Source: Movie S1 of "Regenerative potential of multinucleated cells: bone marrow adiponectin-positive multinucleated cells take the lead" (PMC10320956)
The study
The authors isolate large cells from mouse bone marrow by size filtration, keeping the 20–100 µm fraction, and culture them at low density. They call them large multinucleated cells (LMCs) and study their behaviour in culture and in marrow after injury.

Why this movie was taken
It is part of the basic description of LMCs in the first hours after isolation. Live cells were filmed by time-lapse or video microscopy on an inverted microscope. The view is greyscale transmitted light, with no fluorescent marker or nuclear stain, so nuclei are not specifically labelled. The file opens with a title card, whose "(1)" suggests that there may be more than one clip. A clock is printed at lower left; it reads 00:22:00 in the last usable frame, probably hours:minutes:seconds, though the format is not stated. Frame interval, mouse strain for this clip and scale are not given.

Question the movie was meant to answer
Do the large cells and the small cells near them change in shape, number, position or contact with each other over time, and if so, how and how fast?

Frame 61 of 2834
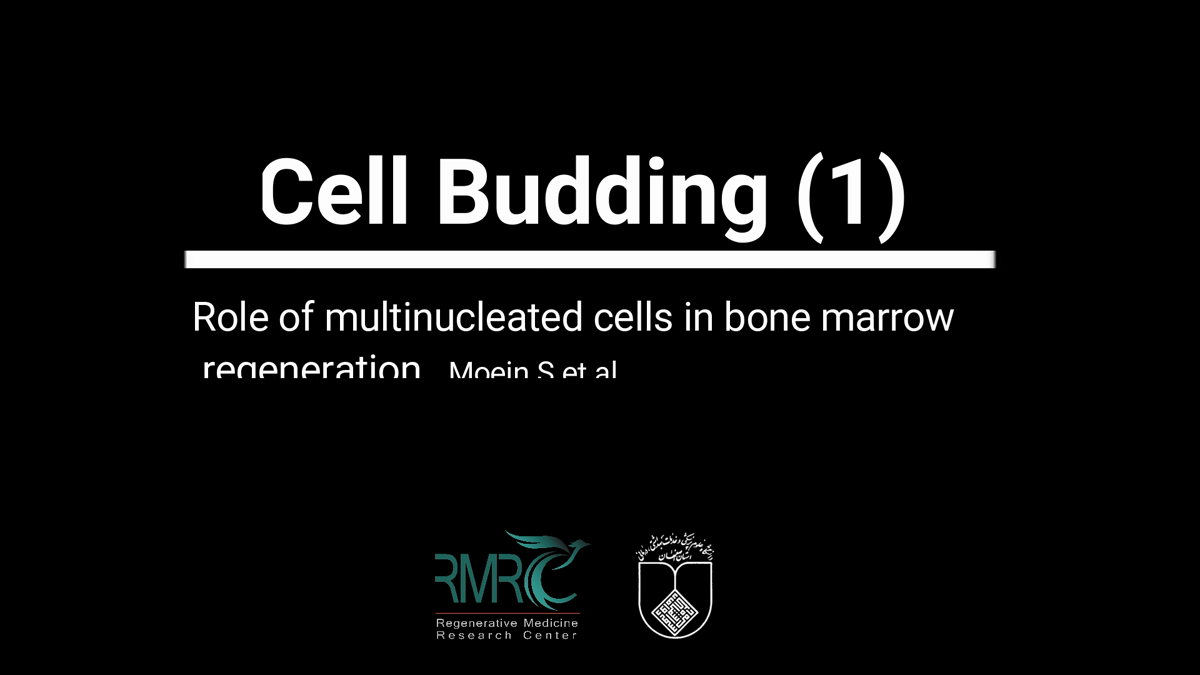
The system is the giant-cell fraction of mouse bone marrow, freshly taken out of its niche and plated sparsely. Marrow is mostly small haematopoietic cells, but it also holds a few very large ones. The best known are megakaryocytes, which become polyploid by endomitosis, usually with one lobed nucleus, and extend proplatelets. Osteoclasts become multinucleated when monocyte-lineage precursors fuse. A 20–100 µm size filter could retain both, as well as macrophages holding engulfed cells and clumps of small cells, so size alone does not fix the identity of an LMC.

The experiment asks whether these cells change shape, number or contacts in their first hours in culture. If a large cell gave off a daughter, a nucleated part should bulge out, narrow at a neck driven by cortical actomyosin, and separate as a lasting cell. Emperipolesis (a small cell leaving a megakaryocyte that housed it), detachment of a neighbour that was only stuck on, and blebbing could look similar, and without a nuclear stain they will be hard to separate.

No cell is visible yet, so the starting state is unknown. The opening card reads "Cell Budding", which is the authors' interpretation and something the coming frames must test.

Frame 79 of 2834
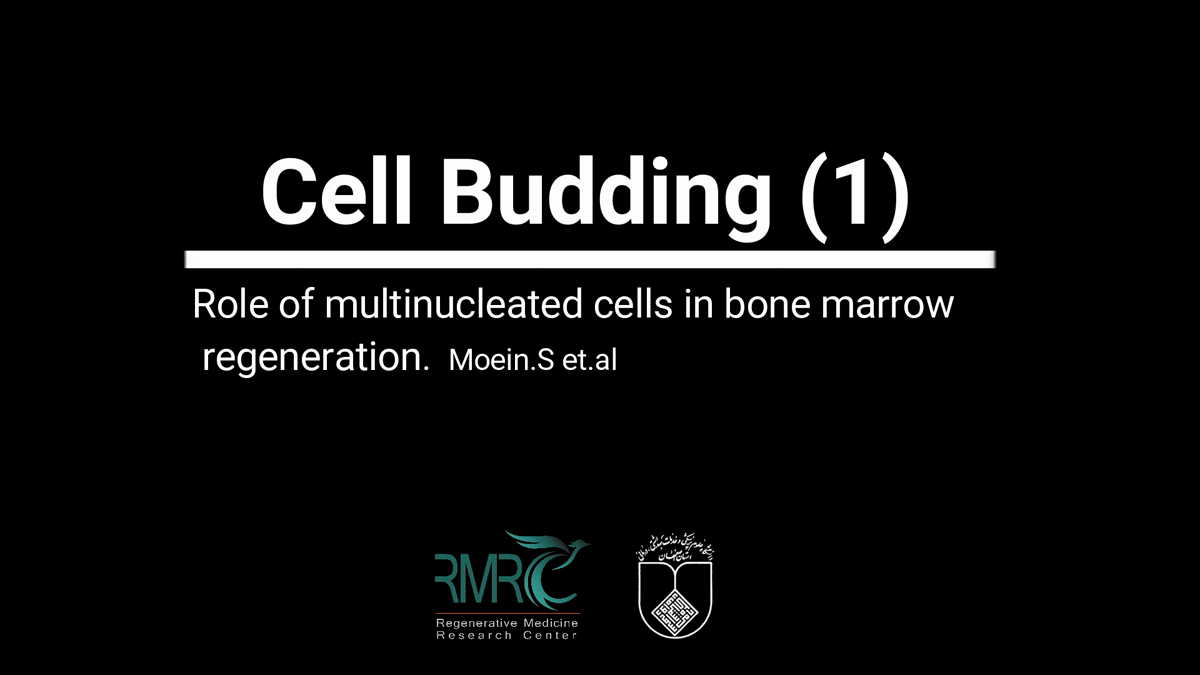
The marrow cells are still out of view: the title card has only finished appearing, so this interval says nothing about the shape, number or contacts of the LMCs. The completed card names "bone marrow regeneration" as the setting, which adds a functional claim to the budding claim.

The two claims need different evidence. A clip of cells in a dish could show a large cell giving rise to a smaller one, but a part in regeneration would also require those offspring to survive, proliferate and contribute to blood or stroma in injured marrow, which this kind of movie cannot show. The first frame with cells will matter most: if small cells already touch or lie inside a large cell at the start, their later separation would fit detachment or emperipolesis as well as budding.

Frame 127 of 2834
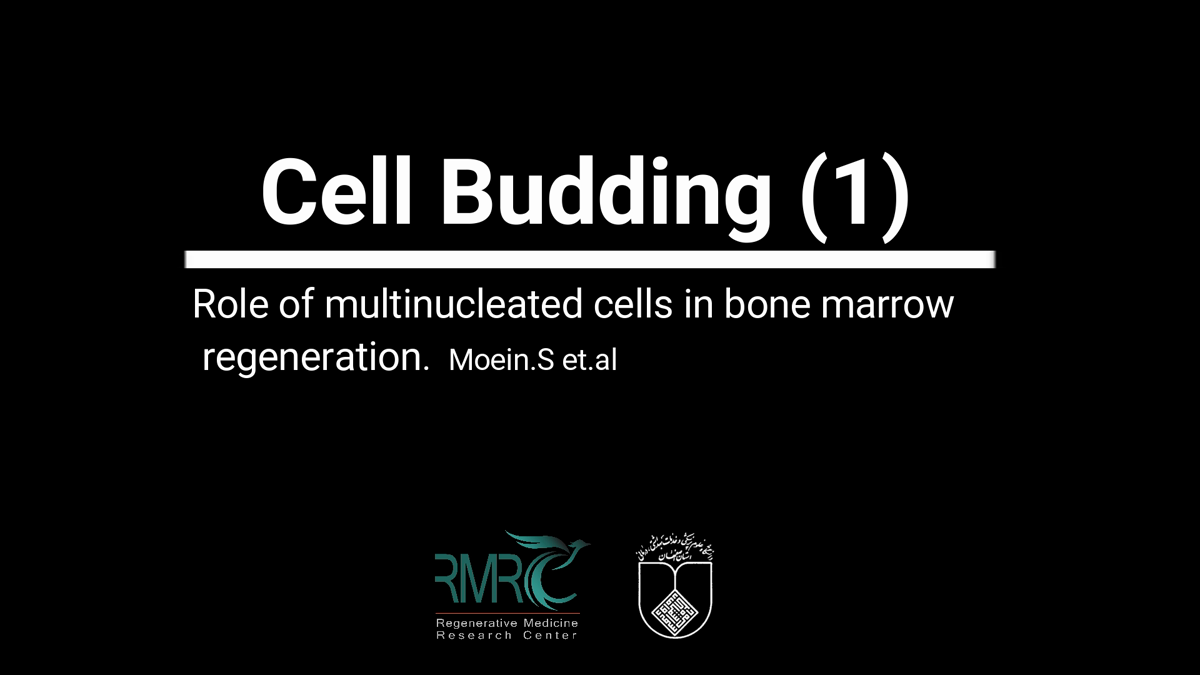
The marrow cells are still not in view: the title card is unchanged since the last note, so this interval gives no evidence about what the LMCs or their small neighbours are doing. The stillness belongs to the card, not to the cells, and should not be read as a quiet period in culture. Biological time should be counted only from the clock printed on the cell footage, because the frames spent on the card carry no culture time.

Both readings of the system therefore remain untested: a large cell that produces a small one through its own cortex, or small cells that were already attached to or housed within it and then leave.

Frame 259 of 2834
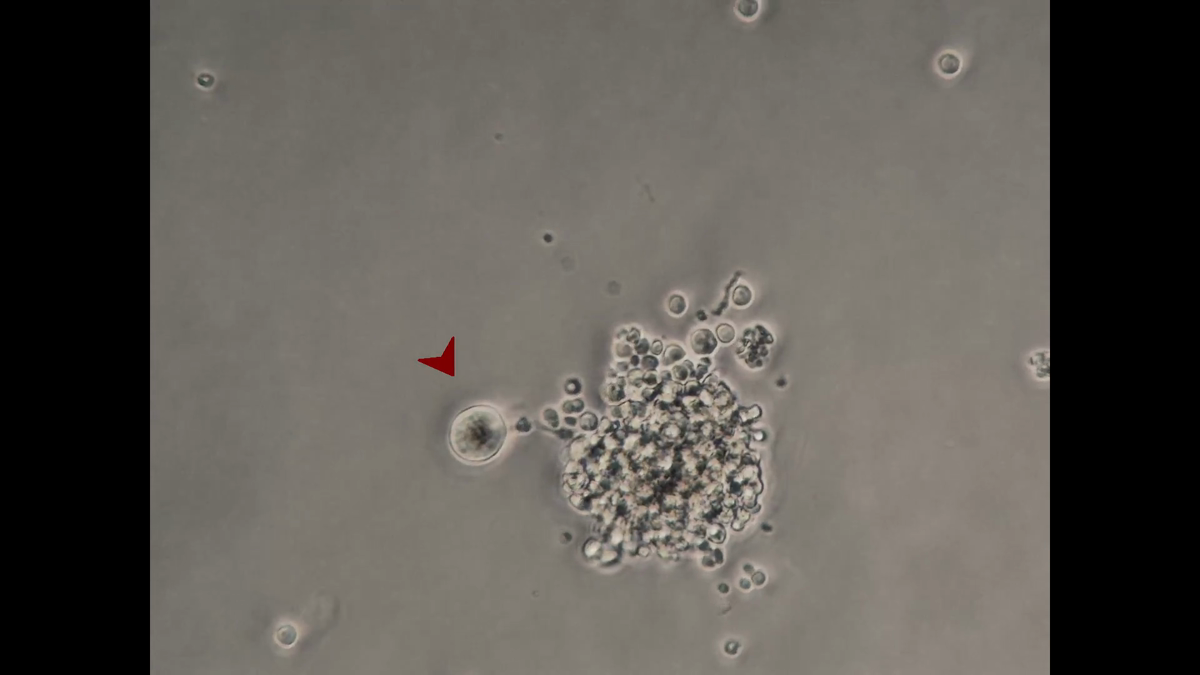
Marrow cells are now in view, and the arrowed large, round cell is moving steadily away from a much bigger cobbled mass by about half its own diameter. It keeps its smooth outline and dark granular centre. The mass stays in place while loose cells and a ragged clump drift past with the medium. Because the large cell moves largely against that drift, flow alone does not easily explain its motion. A strand of small bodies bridges the widening gap. Pushing or relaxation within the strand, or weak motility, could be responsible.

The large cell already lay outside the mass when filming began, so its origin is unseen. No bulge, narrowing neck or severing is visible, and detachment from an aggregate fits at least as well as budding. The mass could be clumped small cells or one heavily blebbed giant cell. The clock reads 00:05:00 partway through, suggesting movement over minutes.

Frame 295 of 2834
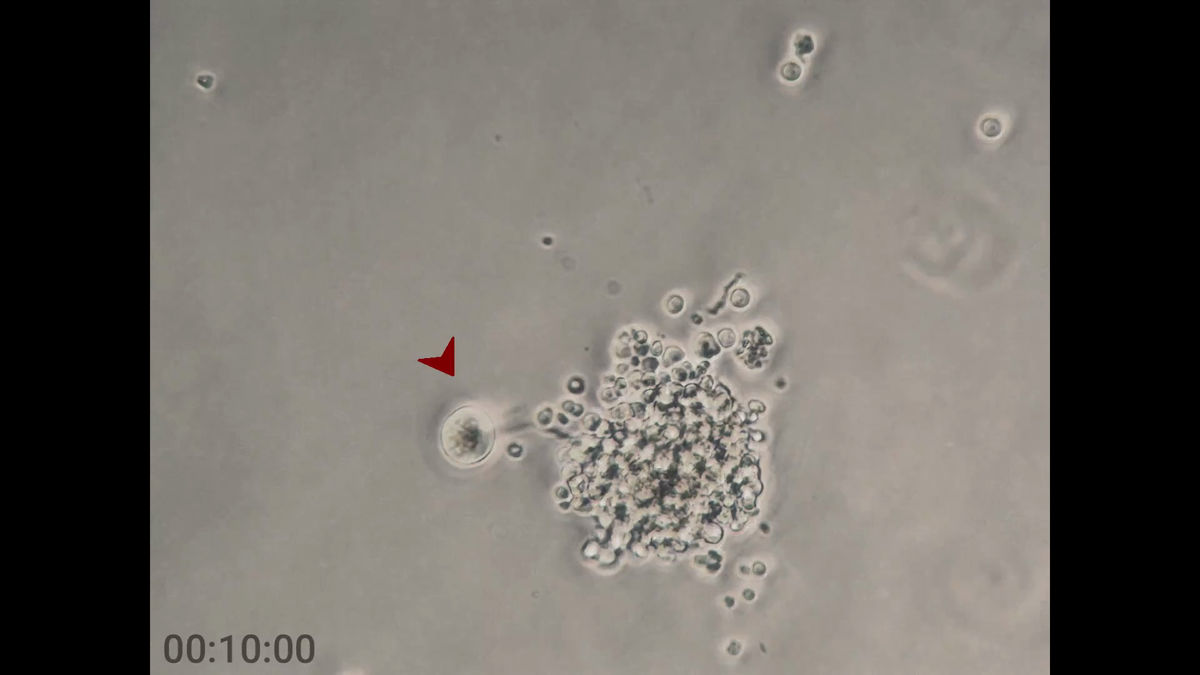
The large round cell is still creeping away from the mass, by about a fifth of its diameter, and its link to the mass now looks like one or two thin processes rather than only the chain of small bodies I described earlier. The dark body that sat between them has swung out of line and lies beside the large cell, while faint, slightly out-of-focus strands cross the gap toward the mass. Loose cells still drift the opposite way, so flow does not easily explain the separation.

The strands could be membrane tethers drawn out as adherent cells part, sticky matrix or DNA from damaged cells, or extensions that push the cell away. In megakaryocytes, microtubule sliding is known to elongate proplatelets, but nothing here identifies that process.

The large cell stays round with its granular centre, and I see no constricting neck or severing. Slow separation with a residual tether therefore fits the clock's 10 minutes better than an observed budding event.

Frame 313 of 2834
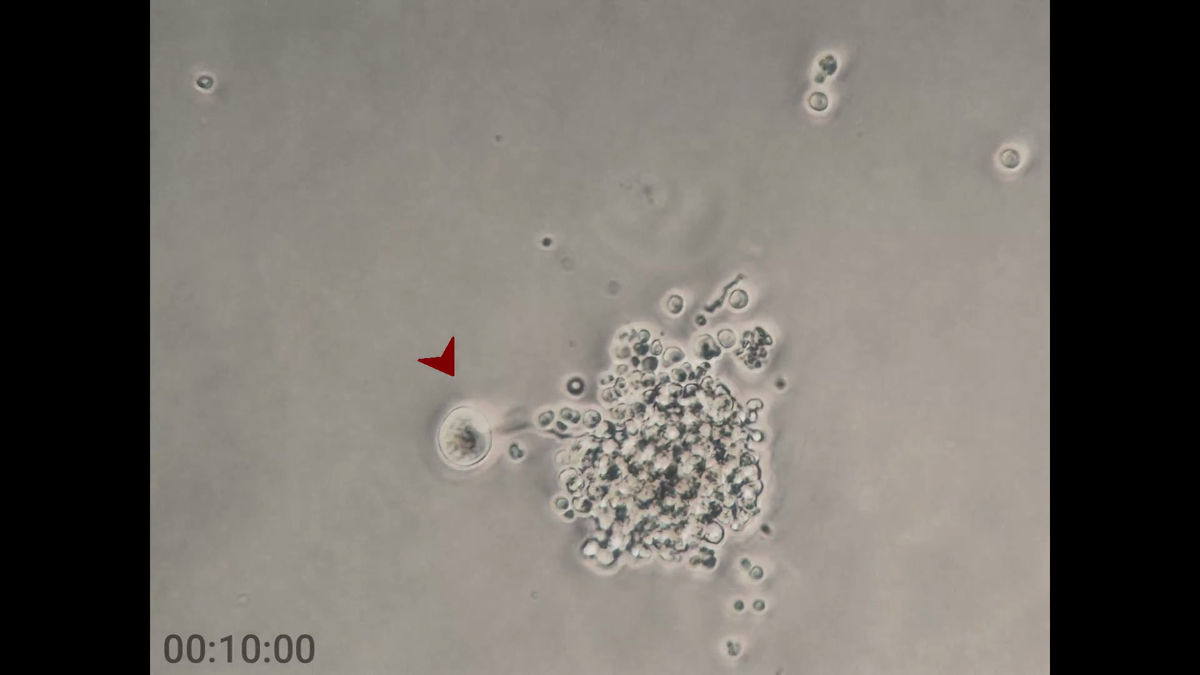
The large cell keeps edging away from the mass, by only about a twentieth of its diameter, which for so short an interval is somewhat slower than before but not a stall. The faint strands across the gap persist with no visible thinning or break, so the link is still being lengthened or paid out. Resistance from the strands or firmer attachment to the dish could be slowing the cell, but nothing here separates these.

Free cells to the far side of the mass meanwhile drift by more than their own diameter, so flow continues there; an isolated small cell beyond the large one hardly moves and is probably attached. The drifting pair opens slightly, revealing a small body between its members, which shows that loosely joined marrow cells can part or rotate without division.

The large cell stays smooth and round, with no new bulge or neck. The clock still reads 00:10:00 because it is shown in five-minute steps, so only an average pace can be given.

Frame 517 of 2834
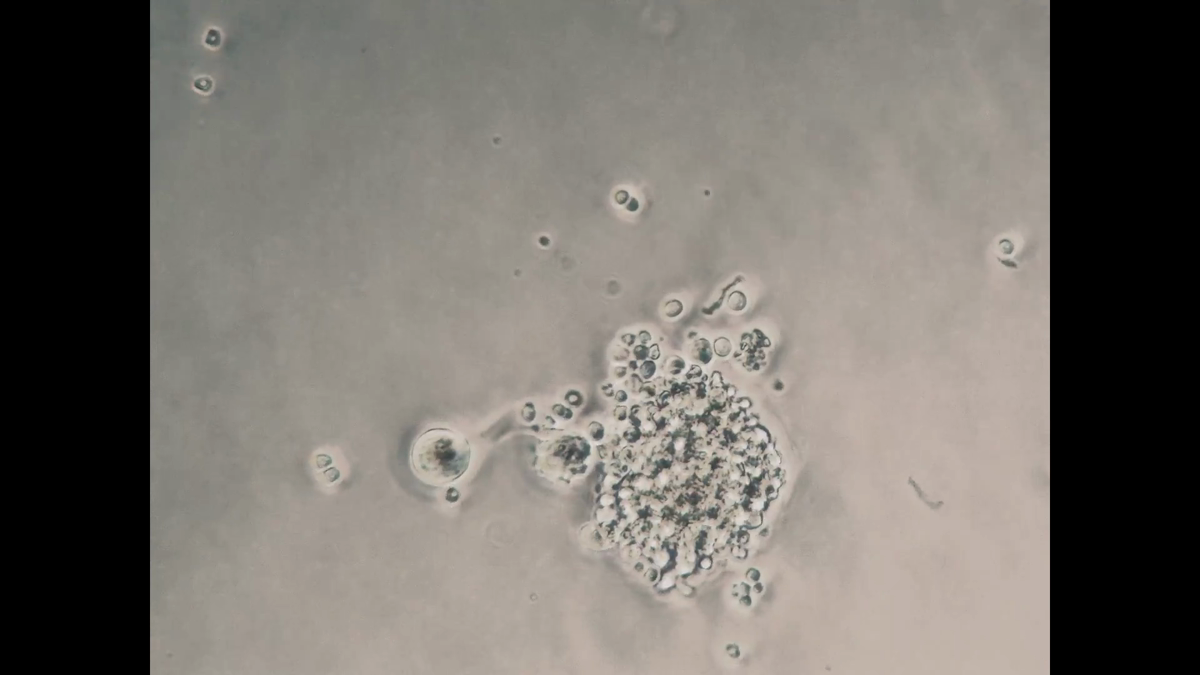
A second large granular cell is uncovered at the edge of the mass facing the first one. It comes into view within about a minute, soon after the 15-minute mark, as the mass slips and bulges the other way while small attached cells hold their places; the mass then goes on shifting more slowly. A pale granular patch already lay at that edge just before, so the mass, probably an aggregate, seems to roll off or compact away from a cell it hid. Outward bulging of one giant cell would also produce a rounded body here, but no neck is visible and the newcomer still abuts the mass.

The first large cell has moved by about half its diameter: it first slides sideways along the mass with little gain in distance, then resumes its outward creep. Its strand persists, curving toward the bead-like cells and the upper border of the newcomer, so the link lengthens or pays out rather than breaks. The small body beside it has travelled around its rim yet stays in contact, suggesting a sticky surface or a turning cell. Smaller cells beyond the mass have clustered, so contacts form as well as break.

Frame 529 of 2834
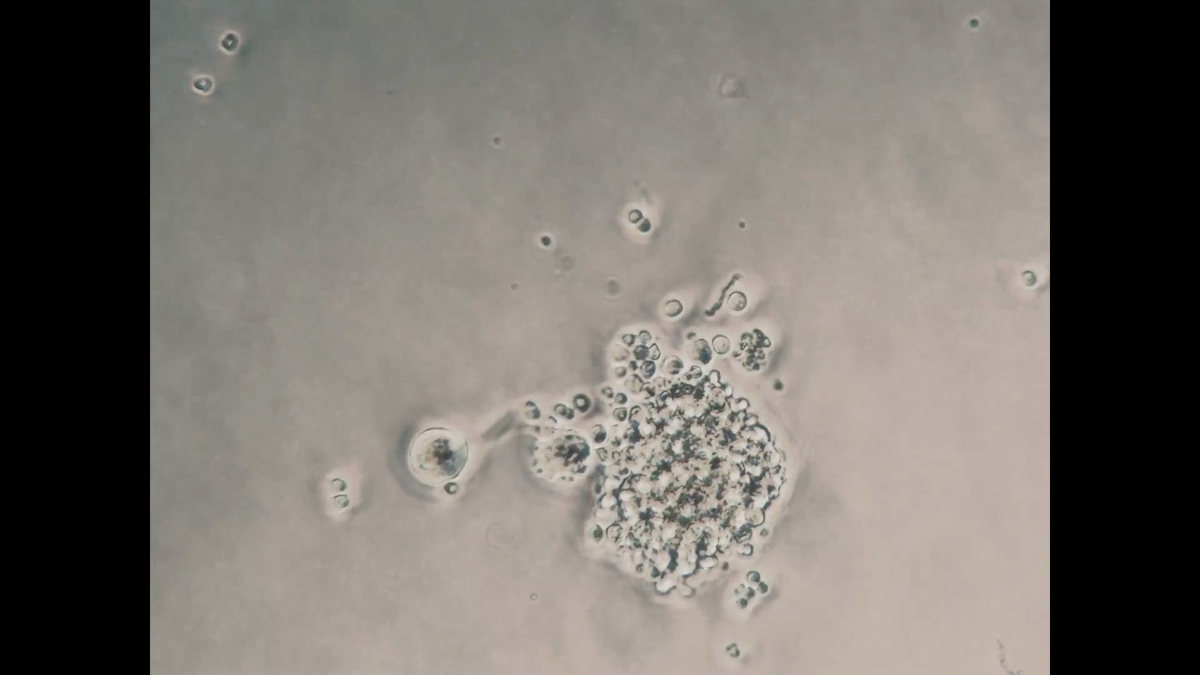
The first large cell alone keeps creeping outward, by only about a thirtieth of its diameter, while the second holds its place against the mass. Their gap therefore widens very slightly while the strand across it stays intact, as expected if the link is slack or is being paid out; nothing here shows the two cells moving as a unit. The newcomer still abuts the mass with no visible neck, while bead-like cells above it slip a little toward the mass, so this edge is rearranging cell by cell, as in a loose aggregate. The small body under the first large cell tucks closer to its rim, which is contact being kept or tightened rather than an offspring leaving.

Around them, flow continues the other way: free pairs drift and turn without separating, but an elongated fragment beside one small cell is swept off faster than that cell. That is passive parting of neighbours, with no division visible.

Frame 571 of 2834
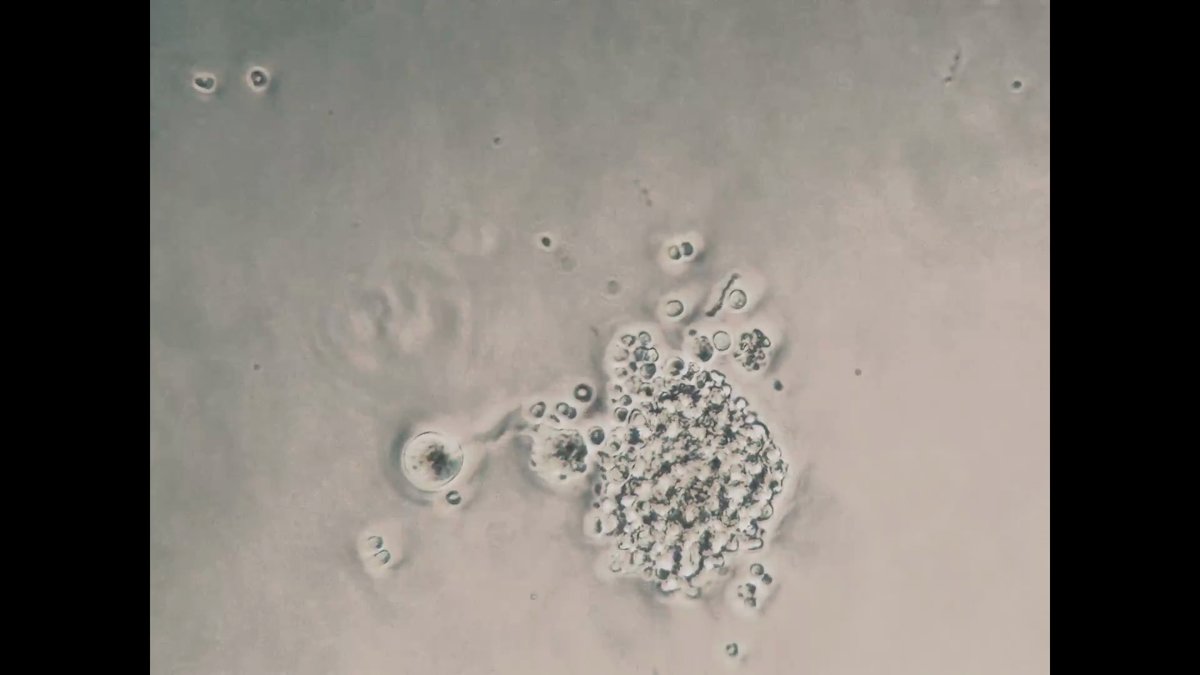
The first large cell keeps pulling away from its companion as well as from the mass. It creeps by about a ninth of its diameter, outward and slightly sideways, while the second hardly moves, so the two are not rigidly coupled. The strand between them follows as a longer, kinked line, which fits a slack, pliable tether being paid out better than a taut one pulling the second cell along. The small body beneath the first cell drops back from its rim and a narrow gap opens, so its closer contact was temporary. That body was outside the large cell throughout the cell footage, so its leaving is loss of contact, not birth of a daughter.

The second large cell still abuts the mass with no visible neck. Bead-like cells above it spread slightly, one sliding outward, as expected of weakly adhesive neighbours. Free pairs drift past the other way without coming apart, so current alone still does not explain the first cell's motion.

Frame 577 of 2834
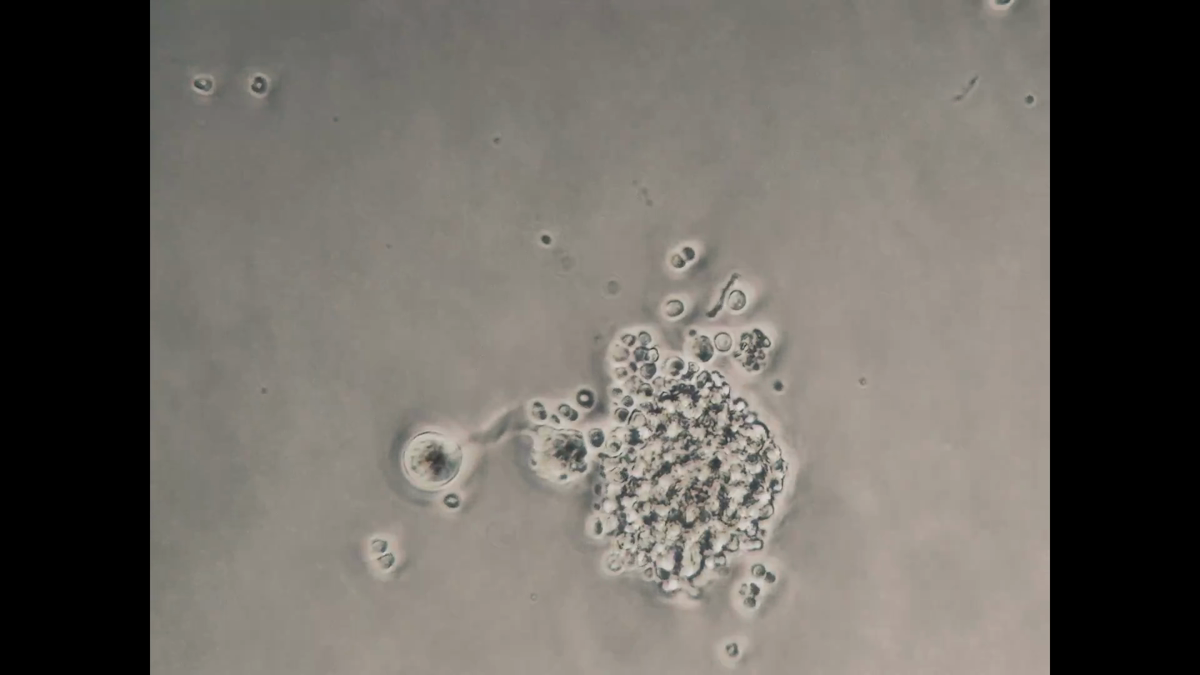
The large cells and the mass hold their arrangement over this short interval, while loose marrow cells around them keep moving. Neither large cell shifts measurably, the second still abuts the mass without a visible neck, and the kinked strand stays in the gap unbroken. At the earlier creeping pace, movement over so few frames would be too small to see, so this is not evidence of a stall.

The free pair just beyond the first large cell slips about half a small-cell diameter past it, and a single cell far beyond the mass travels more than its own diameter, with a nearby fragment turning as it goes. Medium is therefore probably moving around the group, and the large cell's steadiness suggests that adhesion, its weight or the strand resists that current. The small body beneath it stays just off its rim, and the drifting pairs shift or tilt without parting. No cell is added by division or budding here.

